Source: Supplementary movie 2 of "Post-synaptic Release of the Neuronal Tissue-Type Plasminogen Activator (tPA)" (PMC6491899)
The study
The authors tag the serine protease tPA (tissue-type plasminogen activator) and follow it in living cultured mouse cortical neurons, to study how it is distributed and handled in axons and dendrites.

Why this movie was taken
It is the representative axon recording. Neurons at 13 days in vitro were transfected with HaloTag-tPA-SEP. Red is the HaloTag TMR ligand, which labels the total tagged tPA; the pH-sensitive SEP (green) is not mentioned in this movie's caption. Single panel, confocal live imaging at 37°C. The printed clock (min:sec) runs from 00:00 to 04:59; 388 frames, so about 0.77 s per frame (the methods give 0.648 s). Scale bar 10 µm. The white arrow points towards the cell body (soma).

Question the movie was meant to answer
What do the tPA-labelled puncta in an axon do over five minutes, including any movement and its direction relative to the soma?

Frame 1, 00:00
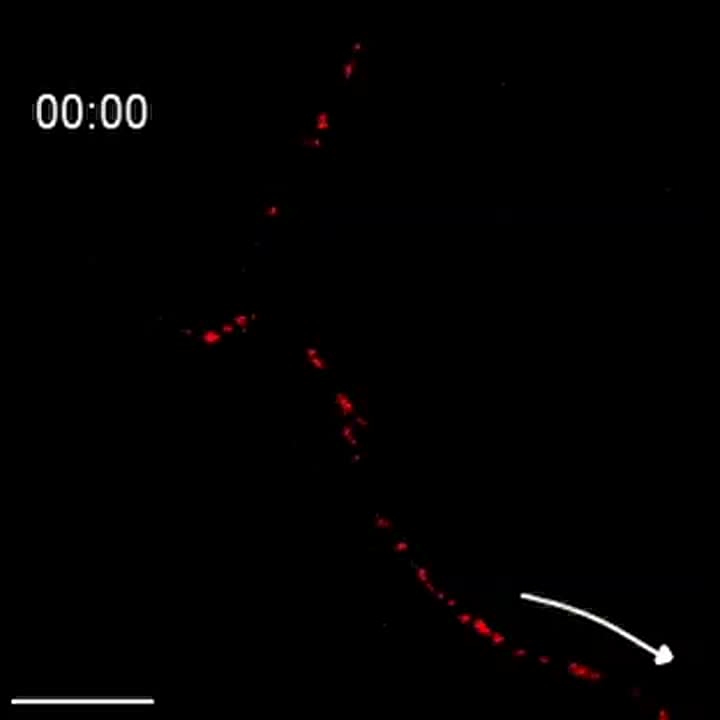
The system is the axon of a living mouse cortical neuron and the vesicles inside it that carry tPA, a secreted serine protease. Neurons are known to pack tPA in the Golgi into regulated secretory vesicles, often of the dense-core type. Motors then haul these along microtubules. Axonal microtubules point their plus ends away from the soma, so a run's direction suggests its motor: kinesins drive outward travel, dynein homeward. Outward runs would supply release sites, while homeward runs could return unreleased vesicles or carry recaptured tPA in endosomes. The TMR ligand marks total tagged tPA, so it cannot by itself tell these compartments apart. The recording asks which carriers move, which way, and which stay put.

At the start, the axon holds its tPA in some thirty discrete puncta strung along a thin path, with almost no signal between them, as expected if the protein is enclosed in membrane rather than spread through the axon. Loading is uneven: brighter, elongated spots on the soma-ward stretch probably represent several carriers crowded together, perhaps at varicosities, among dimmer, perhaps single, ones. Farther from the soma the path appears to fork, with tPA in both arms, although a crossing neurite is possible because the membrane is unlabelled. One frame cannot reveal motion.

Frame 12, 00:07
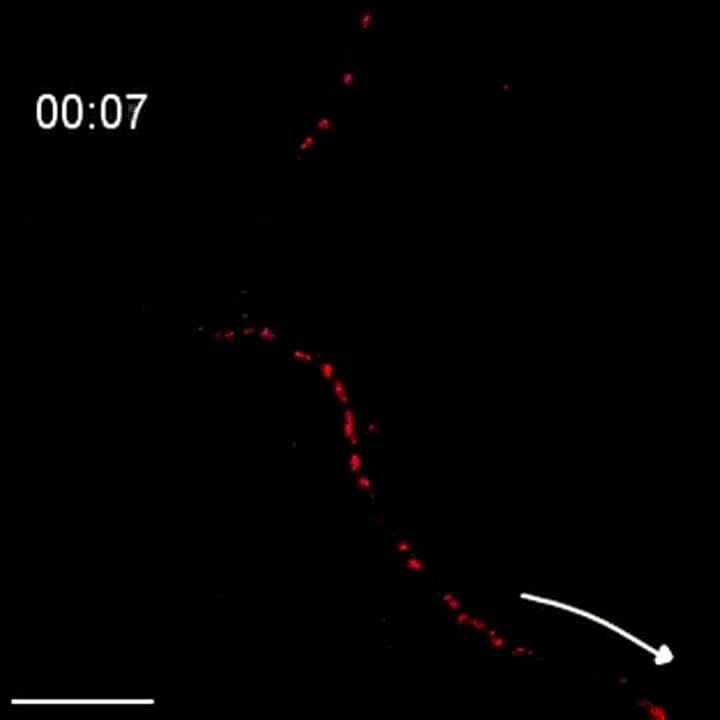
The axon is moving tPA carriers in both directions, and the larger visible flow is homeward. A bright group in one far arm leaves its starting spot, crosses the previously empty stretch near the fork and joins the bend of the trunk, covering several micrometres in about five seconds. At roughly 1 µm/s, too fast and directed for diffusion, it was probably pulled by dynein. The group spreads into a string as it travels, suggesting several carriers running separately. Dimmer puncta from the other arm also seem to drop into the fork early on, which favours a true branch point over a crossing neurite.

In that second arm, the outermost punctum pauses for about three seconds, then runs away from the soma, probably by kinesin. A bright site on the soma-ward stretch stays loaded for about five seconds before thinning, while a small off-axis spot hardly moves, so some carriers are held or dock temporarily. Exact identities are uncertain where puncta crowd.

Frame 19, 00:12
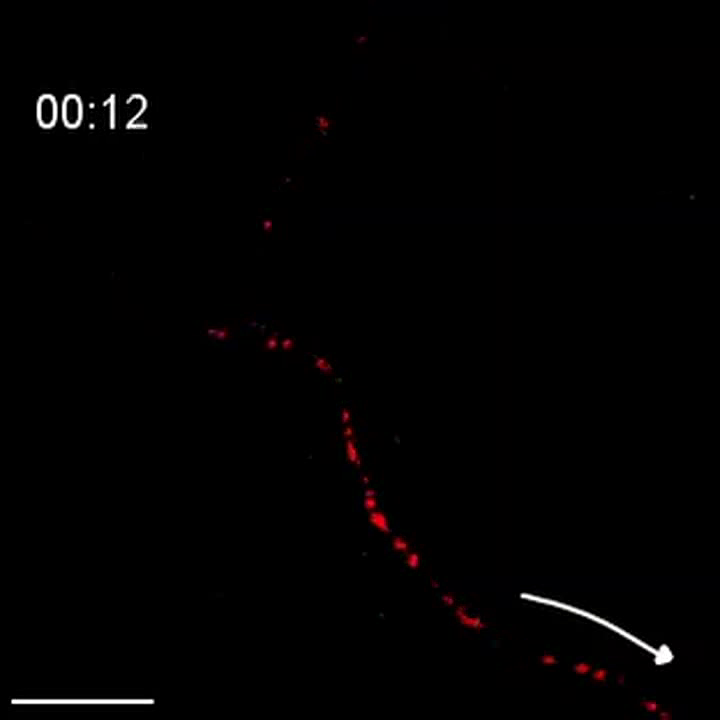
The axon keeps moving tPA both ways at once, while some carriers stay parked beside that traffic. The crowded group in the bend continues toward the soma and feeds the mid-trunk, leaving the bend sparser; its pace, still above 1 µm/s, fits dynein. Farther out, one carrier leaves its neighbours in the second arm and covers about 6 µm toward the fork, while the punctum just behind it does not move. Beyond that, another carrier appears to step outward and then pause.

Near the soma, a bright, elongated cluster appears to advance outward by about 6 µm, stopping briefly on the way, and several separate puncta occupy that stretch by 00:12. It was probably a kinesin-driven convoy whose members uncoupled, though homeward carriers pass through the same stretch.

One mid-trunk site stays occupied while others stream past, so its carrier is probably tethered or lacks an engaged motor; the microtubule track itself is evidently passable.

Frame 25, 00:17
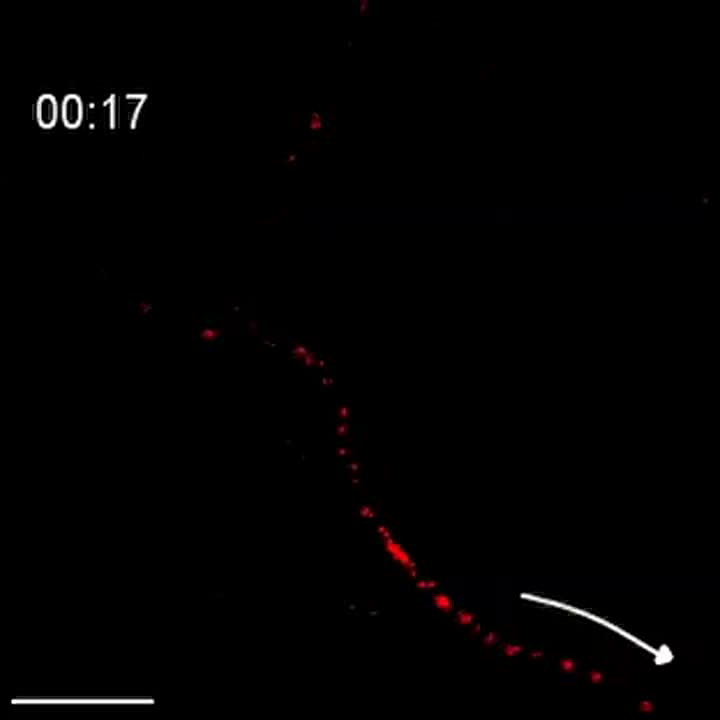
The axon's homeward traffic is slowing into a crowd at mid-trunk. A bright group of tPA carriers comes down from the bend at about 2 µm/s, within dynein's range, and by 00:14 overlaps the bright cluster ahead, forming an elongated mass. That mass then creeps only a few tenths of a µm/s toward the soma, while a punctum ahead of it also moves slowly homeward. Probably a varicosity, shared track or competing motors hold the carriers back; other axons capture dense-core vesicles at boutons. Overlap does not show that they fused. If this cluster includes the mid-trunk site I called tethered, that site is slow rather than fixed.

Resupply from farther out continues: one carrier runs down the upper arm to the fork at roughly 2 µm/s, and another separates from its parked neighbour and follows by about 3 µm. In the other arm, one site stays occupied but flickers. The trunk above the crowd now holds mostly small, spaced puncta. No outward run can be followed confidently here.

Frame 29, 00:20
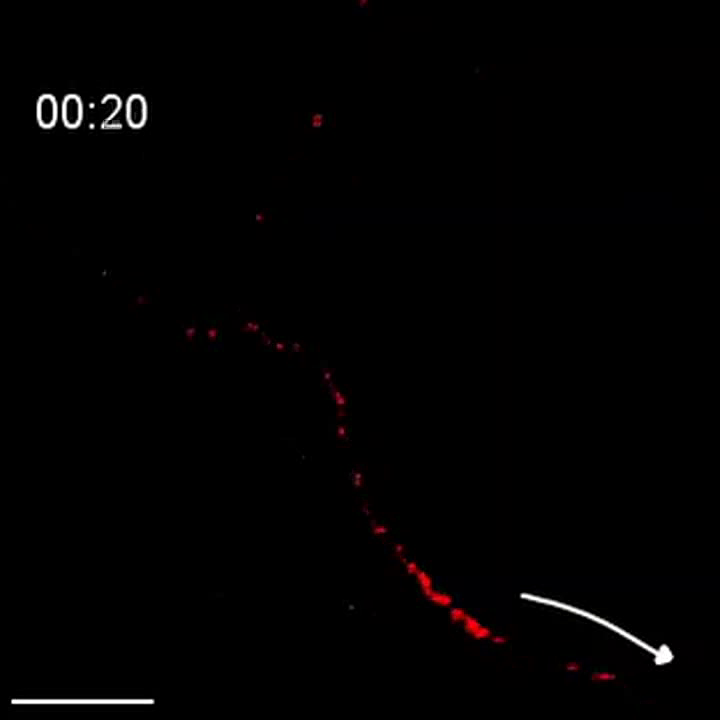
The axon releases its mid-trunk crowd, and the tPA carriers resume homeward travel as a loose convoy. The main mass barely moves at first, then picks up speed and gains about 3 µm by 00:20. The bright cluster ahead keeps pace at nearly 1 µm/s, so both were probably pulled by dynein. The mass stretches as it goes and closes on slower puncta in front, so its carriers evidently do not share one speed. This weakens capture at a bouton as the cause of the slowdown and favours a brief stall, perhaps from motor competition or a local obstacle. The stretch just soma-ward has thinned, probably because leading carriers moved on.

At the bend, the axon holds a bright group for about 1.5 s before it breaks up: some puncta enter the trunk, while others appear along the path toward the fork, possibly starting outward. In the upper arm, the carrier that left its parked neighbour continues homeward by about 5 µm; the neighbour stays put.

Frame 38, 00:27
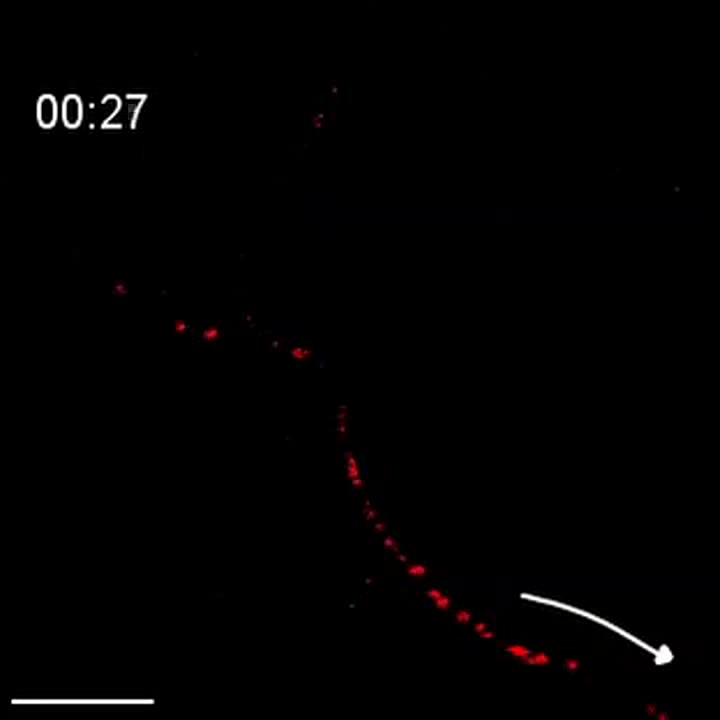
The axon's homeward convoy moves in stops and starts, and its carriers come apart. The leading tPA mass stalls until about 00:23 with other carriers crowded against it, then advances roughly 4 µm by 00:26, slightly above 1 µm/s, and slows again. This fits repeated motor disengagement or opposing motors better than capture at one fixed site. Behind it, the trailing mass breaks into a chain of separate puncta, confirming that it was many carriers rather than one fused compartment. Part of that mass appears to creep outward at first, and a brighter group later occupies the upper trunk. Some carriers may therefore have switched to kinesin-driven travel, but crowding prevents a firm track.

Nearer the soma, leading puncta travel a few µm homeward and linger. The lone carrier in the upper arm reaches the fork by about 00:25, while its old neighbour remains parked. A brighter group then collects at the bend and pauses, leaving a gap below it.

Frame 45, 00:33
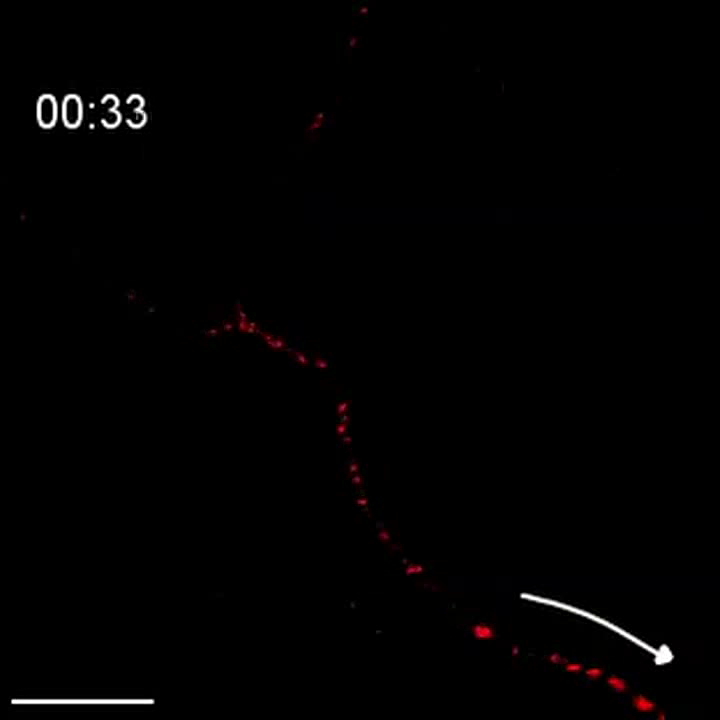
The axon now shows its two-way traffic more clearly: homeward carriers drain toward the soma while others probably run outward. Nearest the soma, the leading tPA mass breaks from its pause and covers about 5 µm in roughly four seconds, a pace within dynein's range. Its members continue as a spaced chain. The compact group behind lingers at one spot until about 00:31, then advances only 2 µm, so the gap between them widens. Separate stalls within one stretch suggest that each carrier's own motors or attachments matter, as well as the local track.

In the upper trunk, a bright group appears to climb steadily away from the soma to the bend at over 2 µm/s, and a second seems to follow. This strengthens the earlier hint of kinesin-driven travel, though similar neighbours keep identities uncertain. The fork then fills with small puncta, probably from several directions. In the upper arm, the parked carrier still holds its place while others appear beyond it.

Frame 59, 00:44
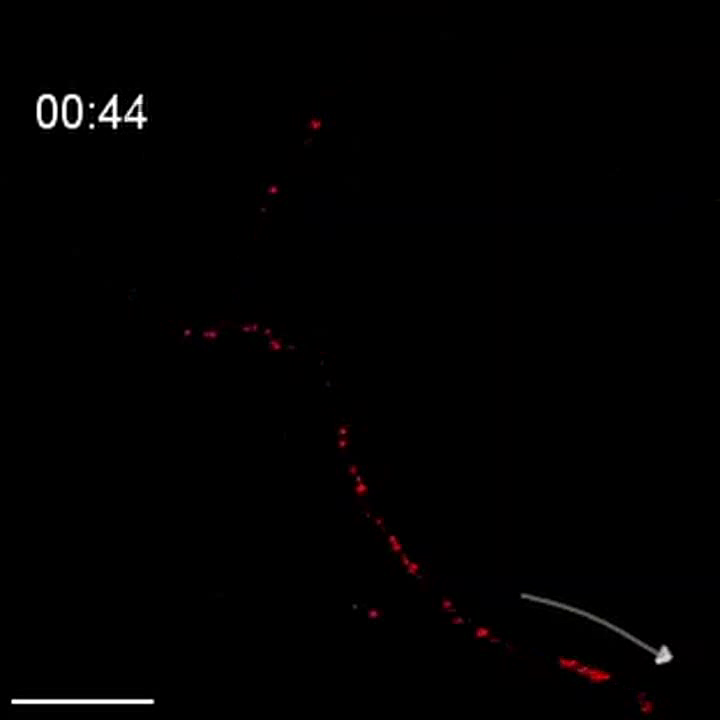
The axon keeps sending tPA carriers homeward, but now stalls them repeatedly at the same places. One mid-trunk site stays loaded throughout, gathering a string of puncta behind it by 00:40. About 7 µm closer to the soma, the bright stalled group splits around 00:35: most of it advances nearly 3 µm and pauses again, while a dimmer remnant holds the old spot. By 00:44 an elongated cluster has formed farther homeward, probably from that group. My earlier preference for purely motor-based stalls now looks too strong: fixed stopping points suggest varicosities or local track features, with individual carriers escaping when dynein re-engages.

In the upper arm, a carrier comes in at about 2 µm/s, slows and meets the parked one by 00:40. One punctum then leaves homeward at about 1.5 µm/s while the site stays occupied, so either the newcomer passed through or the two exchanged places. In the other arm, a punctum appears to run outward about 4 µm between 00:38 and 00:40, probably on kinesin, and rests there for a second or two. One then returns about 4.5 µm toward the fork, perhaps the same carrier after its motors switched. In the upper trunk, another punctum creeps outward by over 1 µm toward the site just below the bend, so two-way traffic continues at low density.

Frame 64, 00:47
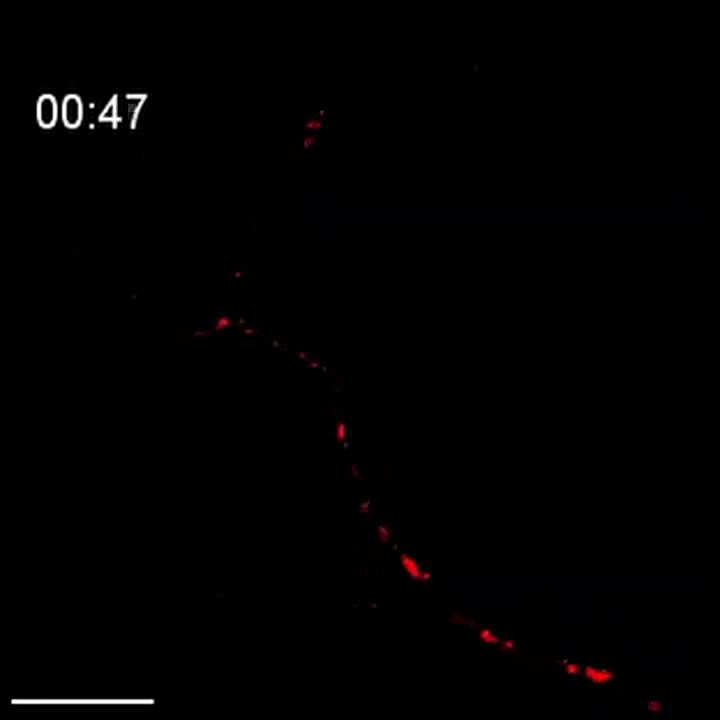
The axon parks its homeward tPA carriers at fixed sites, and this interval strengthens that reading. The mid-trunk site holds its place while a group comes down on it at up to about 2 µm/s, slows within the last few micrometres and packs in behind, so the site is brighter by 00:47. The next site, 7 µm closer to the soma, and the cluster beyond it hold their leading spots too. Because carriers arrive at dynein-like speed and then stop, the limit is probably local, such as a varicosity, rather than a lack of motors.

Beyond the bend, a carrier runs down the upper arm toward the fork at nearly 2 µm/s, while its old stopping place resolves into several puncta. Carriers from the other arm bunch at the fork as those ahead move into the bend. Near the soma, a dim punctum possibly runs outward at about 1 µm/s. An off-axis spot also sets off and vanishes, probably within a separate process.

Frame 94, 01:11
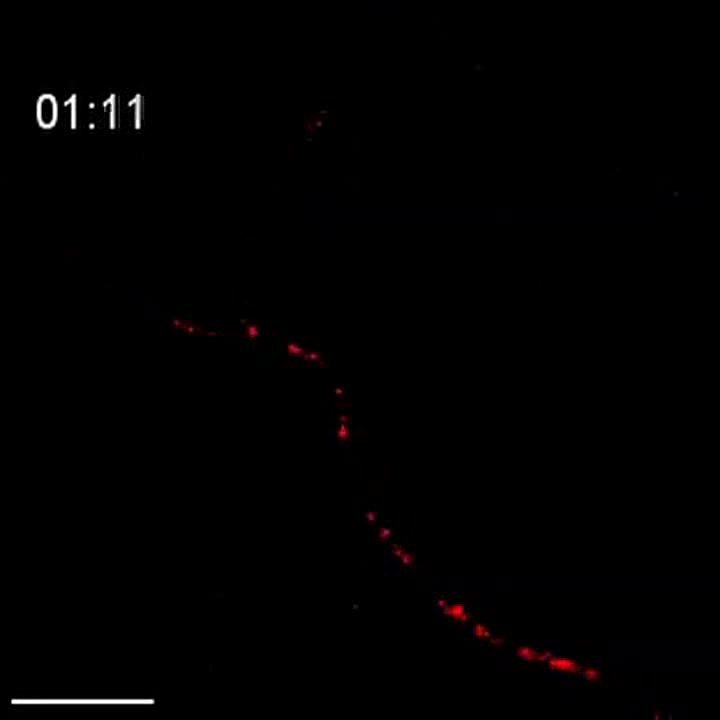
The axon keeps some tPA carriers parked while others stream past them. By 00:51 the mid-trunk site has shed most of its packed group. A chain stretches to the next site, about 7 µm homeward, so the carriers probably left one after another on dynein. The mid-trunk site loses its steady punctum around 00:58, so it held tPA only temporarily. The lower site and the one just below the bend, by contrast, stay occupied throughout without measurable shift while their neighbours rearrange. They probably contain docked carriers, although a quick exchange of one for another would look the same.

In the upper arm, a carrier comes in from farther out at 00:55, slows to under 1 µm/s at the parking place near 01:00, then runs on to the fork by 01:07 at nearly 2 µm/s. This looks like one carrier passing the parked one rather than an exchange. With puncta from the other arm, it helps to reload the path toward the bend.

Near the soma, a bright cluster appears at about 01:02 and advances outward without a break, covering about 7 µm by 01:11. At about 0.8 µm/s this is a convoy moving away from the soma, probably on kinesin.

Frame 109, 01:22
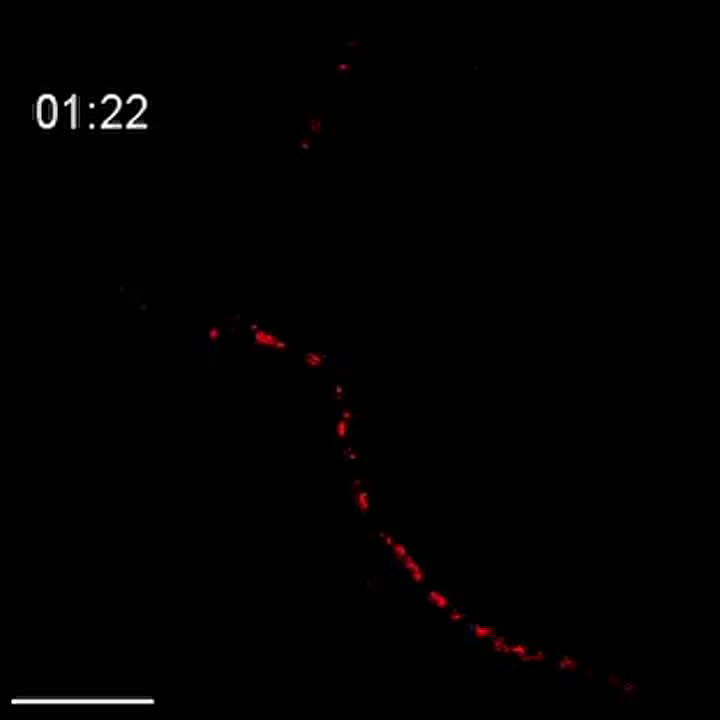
The axon keeps its tPA convoy moving outward, the clearest sustained run away from the soma so far. The bright mass nearest the soma advances about 6–7 µm between 01:11 and 01:19, averaging near 0.8 µm/s, so kinesin probably pulls it. It alternately lengthens and bunches on the way, then breaks into a chain reaching toward mid-trunk by 01:22. It passes over the occupied lower site, which remains behind, so a parked carrier need not block the track. The soma-ward stretch dims as the convoy leaves, although homeward carriers mix with its front.

Meanwhile, a bright group rounds the bend homeward at about 1.2 µm/s and packs against the occupied site just below it by 01:16. The puncta that gather past that site by 01:19 appear to have come the other way: they climb more than 3 µm from mid-trunk at just over 1 µm/s, ahead of the convoy. The site itself stays loaded as carriers approach from both sides, which favours a docked carrier over a simple queue.

In the upper arm, the parked carrier persists and others appear on either side of it. Around the fork, carriers gather and move toward the bend by 01:22, renewing the homeward supply.

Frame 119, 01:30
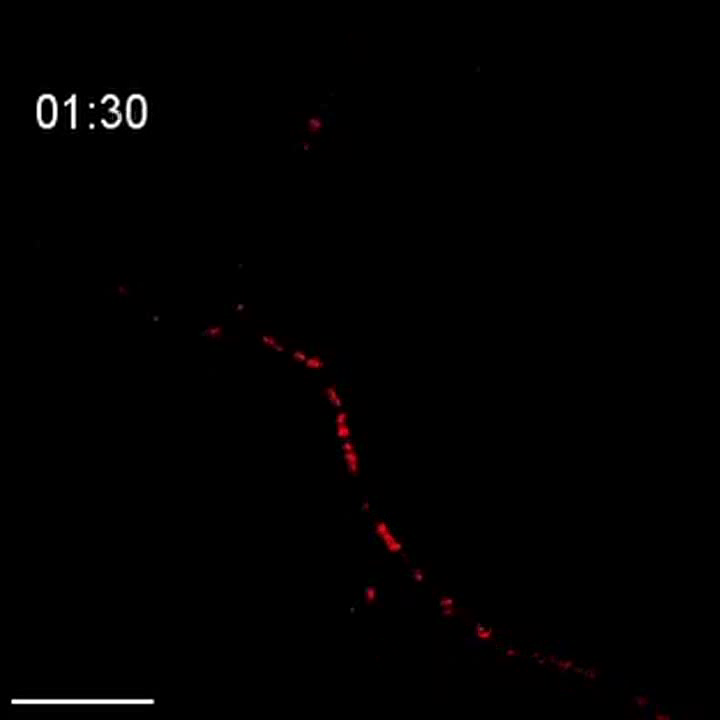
The axon now pits its two traffic streams against each other at mid-trunk, where tPA carriers pack together. The main body of the outward convoy creeps only about 2–3 µm farther until 01:28, as homeward puncta just ahead apparently join its front; both flanking stretches thin. The resulting elongated mass then stays nearly still, though I cannot separate the carriers within it. Opposing motors or a varicosity could hold it, so the convoy's kinesin-driven run has at least paused.

Nearer the soma, a bright punctum pauses until about 01:26, then runs homeward at roughly 1.4 µm/s toward the edge of view, probably on dynein. At the bend, another group rounds the corner at just under 1 µm/s, pauses for about 2 s, then apparently hops the last few micrometres to load the site just below by 01:30. That site has stayed occupied throughout, again supporting a local holding place.

The parked upper-arm carrier persists. Off-axis, a punctum brightens and apparently jumps nearly 5 µm, probably in a separate process whose polarity is unknown.

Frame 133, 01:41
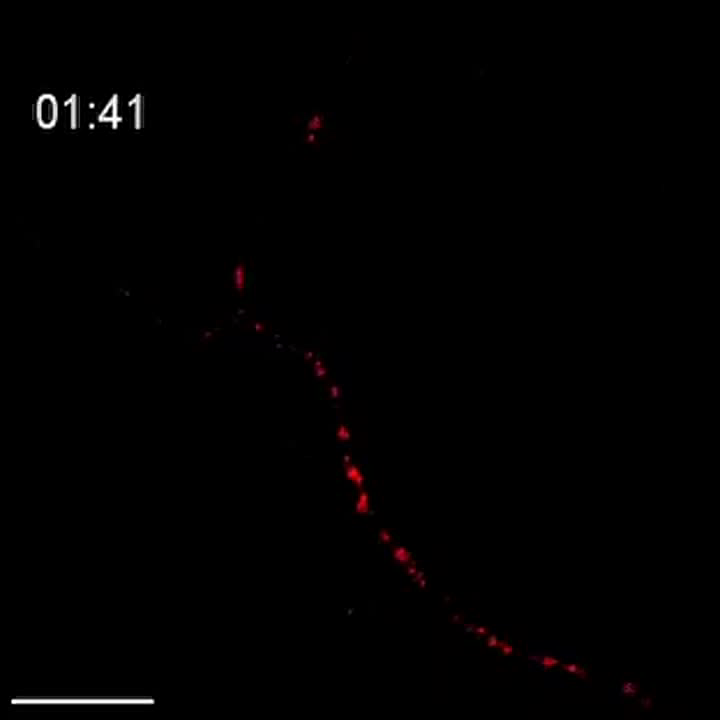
The axon clears part of its mid-trunk jam homeward while new tPA carriers run out along the upper arm. The packed mass loosens by 01:32, when puncta ahead of it are already moving homeward. They cover about 2 µm at roughly 1 µm/s by 01:34, probably on dynein, leaving a gap of about 7 µm. The outward side of the jam brightens and creeps about 1 µm farther from the soma until 01:38, so some of its carriers probably still have kinesin engaged. A string partly refills the gap by 01:39 and appears to continue homeward. Sites about 2–3 µm apart in the trunk stay occupied as their load changes, again favouring local holding.

In the upper arm, one carrier leaves the fork about 01:30 and covers some 13 µm outward in about 10 s, slowing as it nears the parked carrier by 01:40. By 01:41 a brighter, elongated one follows it from the fork. Both are probably on kinesin.

The off-axis punctum continues at about 1.5 µm/s and vanishes by 01:32, still about 2 µm short of the trunk. Nothing shows it joining the axon, so a separate process remains the simpler reading.

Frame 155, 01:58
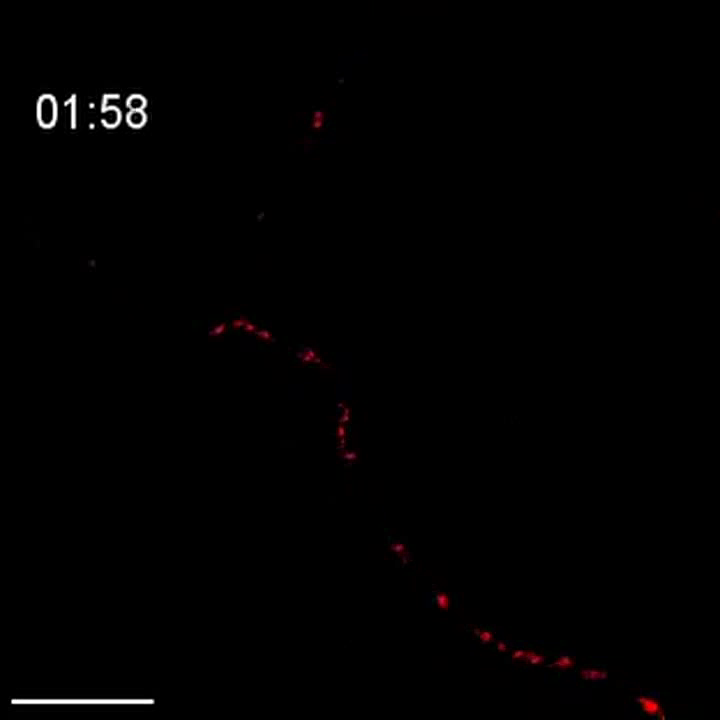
The axon flushes its mid-trunk homeward while sending carriers out along the upper arm. The former jam strings into a chain and travels 3–4 µm by 01:44, at just over 1 µm/s, with the group ahead slightly faster; both are probably on dynein. Carriers then pack by 01:50 at a site about 12 µm closer to the soma and leave it as a spaced chain. That site and another below the bend stay loaded throughout, supporting fixed holding places beside moving traffic. By 01:58 a gap of about 7 µm has opened in mid-trunk.

In the upper arm, the elongated carrier does run outward, at nearly 2 µm/s, and pauses for about 3 s some 4 µm short of the parked carrier. By 01:53 it has drawn level and passed, and by 01:55 it lies more than 5 µm farther out while the parking place stays occupied. The parked carrier therefore does not capture or block it. A dim third carrier follows, creeping outward at about 0.3 µm/s. Puncta also creep outward from bend to fork, so kinesin probably drives most of the flow on this side of the trunk. Near the soma, tPA brightens by 01:58, but its direction of arrival is unclear.

